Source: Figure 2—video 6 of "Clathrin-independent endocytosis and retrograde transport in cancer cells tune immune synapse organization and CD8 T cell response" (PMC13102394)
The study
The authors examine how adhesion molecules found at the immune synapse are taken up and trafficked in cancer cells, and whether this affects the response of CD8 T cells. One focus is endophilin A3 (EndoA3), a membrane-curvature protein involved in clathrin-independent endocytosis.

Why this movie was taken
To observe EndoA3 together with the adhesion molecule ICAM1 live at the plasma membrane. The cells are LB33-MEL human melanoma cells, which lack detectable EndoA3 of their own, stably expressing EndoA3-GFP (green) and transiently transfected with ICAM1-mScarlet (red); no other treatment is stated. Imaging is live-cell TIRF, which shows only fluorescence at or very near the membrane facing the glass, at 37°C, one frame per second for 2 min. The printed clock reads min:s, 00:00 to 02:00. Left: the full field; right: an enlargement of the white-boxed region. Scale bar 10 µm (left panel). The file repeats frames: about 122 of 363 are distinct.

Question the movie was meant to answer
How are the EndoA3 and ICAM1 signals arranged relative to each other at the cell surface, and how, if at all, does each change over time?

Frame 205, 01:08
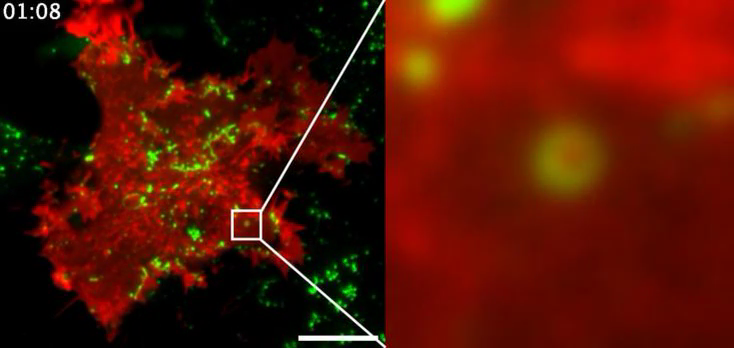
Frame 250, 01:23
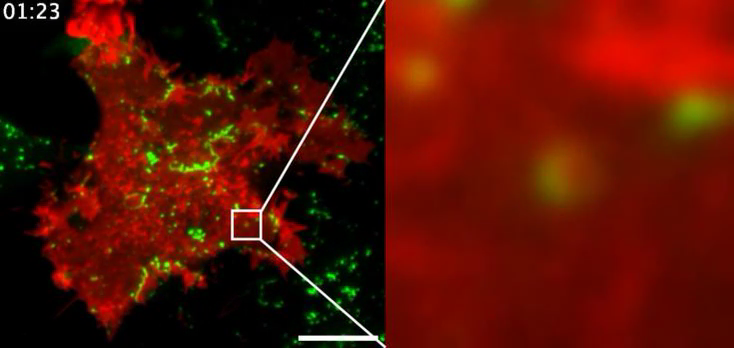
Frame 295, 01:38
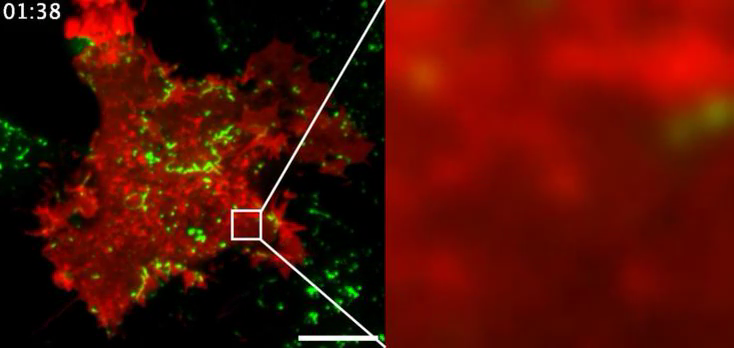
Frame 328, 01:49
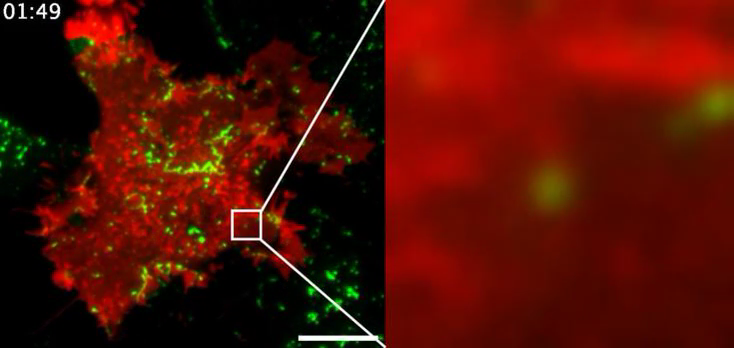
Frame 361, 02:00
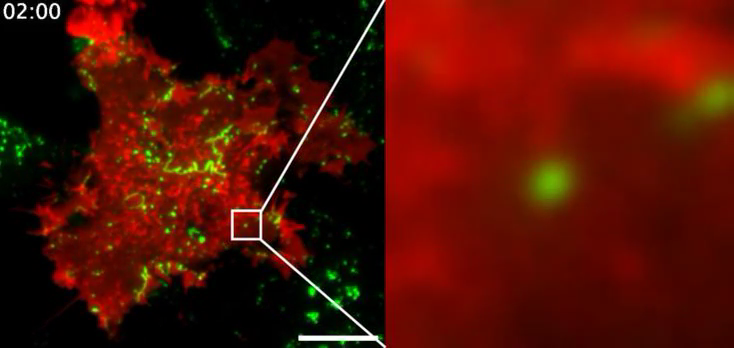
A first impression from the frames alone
EndoA3 leaves first and the concentrated ICAM1 stays behind at the surface. Seen: the EndoA3 ring becomes a one-sided arc by 01:23, a faint remnant by 01:29 and background by about 01:34, while an ICAM1 spot remains distinct through 01:42 at roughly 1.5 times the surrounding membrane. Established: in the simplest model of scaffold-driven uptake, cargo and scaffold leave the evanescent field together or the cargo goes first. Inference: the scaffold can come apart in place (an abortive or paused event), and something other than visible EndoA3 then holds ICAM1 together, such as membrane curvature, a cortical or ERM link, a lipid domain or other endocytic proteins. A carrier that has been cut off but stays close to the glass after shedding its scaffold is a second possibility.

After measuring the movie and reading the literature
Membrane-bending protein leaves; ICAM1 spot stays behind
At one spot on one melanoma cell, a ring of the membrane-bending protein endophilin A3 vanished while the adhesion molecule ICAM1 at its centre stayed about 10-13 more seconds and then faded as endophilin A3 came back nearby; whether any of this was uptake was not tested.

What is missing comes first. Whether the leftover ICAM1 is on the surface or in a carrier just beneath it cannot be told here, and the many-site test could not be made: the small panels carry false red from green puncta. At face value that survey (7 of 30 red-positive sites stayed red) opposes any general rule. What follows is one site in one cell.

EndoA3 is thought to bend membrane and help carry adhesion molecules such as ICAM1 inward. If a shrinking ring marked uptake, scaffold and cargo should leave the glass-facing surface together, or the cargo first. At the featured site (1 of 1) they do not. The ring opens into an arc at 85-88 s and is at background by 94 s, while ICAM1 inside it keeps about 1.4-1.5 times the surrounding brightness to about 104 s, above local fluctuations in six of six sampled frames at 90-100 s. Focus and overall ICAM1 brightness are steady, and green adds little red in the enlargement. EndoA3 then returns from 104 s about 0.1-0.2 µm away, and the ICAM1 spot fades.

The cause is inference. The spot is the tip of a finger from the bright ICAM1 ridge. Across the cell such contrast is ordinary, 58th percentile, and matched EndoA3-free places keep it 70% of the time. When it fades, a peak remains higher on the finger, so retraction is as possible as uptake. The simplest reading is that EndoA3 assembled on, and fell off, a standing ICAM1-rich feature. ICAM1 did drift with the ring beforehand, which speaks for some link.

None of the five other movies repeats the full sequence. Video 4 has a short partial version (about 5 s, with some EndoA3 remaining); in video 1 the ICAM1 spot appears during ring collapse rather than staying; video 7 has the opposite order.

The paper describes an ICAM1 patch that shrinks and disappears. Its figure supplement shows EndoA3 absent at 100 s and back at 120 s, uncommented in the passages read. Endophilin patches that dissolve without endocytosis and re-form nearby are known from fast endophilin-mediated endocytosis (PMC7319585). What is left as new is dissolution around already concentrated cargo, seen once. The useful caution is narrow: at this site, loss of the EndoA3 ring did not coincide with loss of ICAM1. Raw two-channel data and a surface-only ICAM1 label would decide.

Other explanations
(a) Two-wave event: something else holds ICAM1, EndoA3 returns and ICAM1 is then removed. For: fading coincides with the return. Against: single event; the new spot lies about 0.1-0.2 µm away and keeps growing after ICAM1 has faded; the finger may simply have retracted. About 0.17.
(b) Cut-off carrier that shed its scaffold and hovers near the glass. For: allowed by TIRF. Against: steady brightness, attached to a surface finger. Not tested directly. About 0.1.
(c) Chance ICAM1 fluctuation under a passing ring. For: 58th percentile across the cell, and 70% persistence. Against: centred in and moving with the ring, locally exceptional. About 0.13; grades into the best reading.
(d) Focus, bleaching, bleed-through, repeated frames: not supported in the enlargement.

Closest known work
Nearest: PMC7319585 (FEME review, passages read): endophilin clusters last 5-15 s, then abort, 'dissolution without endocytosis', and new ones form nearby. Same: assembly, dissolution and nearby re-formation. Differs, and is all that is left as new: here a 0.5-0.6 µm EndoA3 ring dissolves around ICAM1 that is already concentrated and remains for a while, n = 1.
PMC7081352 (EndoA3 and CD166, passages read): about 90% of EndoA3 spots last under 30 s, but about 80% exceed 50 s at CD166 clusters; CD166 tail pulls down ezrin. No cargo outlasting EndoA3 in the passages read.
PMC12457278 (endophilin review, passages read): ICAM1 listed as EndoA3 cargo; nothing found on order of loss.
Title and abstract only: PMC5663480 (endophilin excess inhibits fission), PMC7192580 (abortive clathrin coats).

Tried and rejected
The key population test came out unusable. 233 EndoA3-loss events from four small panels were aligned. Taken at face value they speak against the finding as a rule: mean red fell with green, and of 30 red-positive sites only 7 stayed red after EndoA3 loss (2/11, 3/6, 2/3, 0/10), against 52-77% in control positions. But off-cell EndoA3 puncta in the main movie carry false red contrast of 0.34-0.43 of green (cause not established, colour compression likely), which would create the same fall, so it counts neither way.
The first mapping to the small panel was misplaced and replaced by registration. The drop test in a check went against a fall at EndoA3 return (observed -3.3, i.e. a rise) and is affected by the same crosstalk. The leftover's own persistence is ordinary.

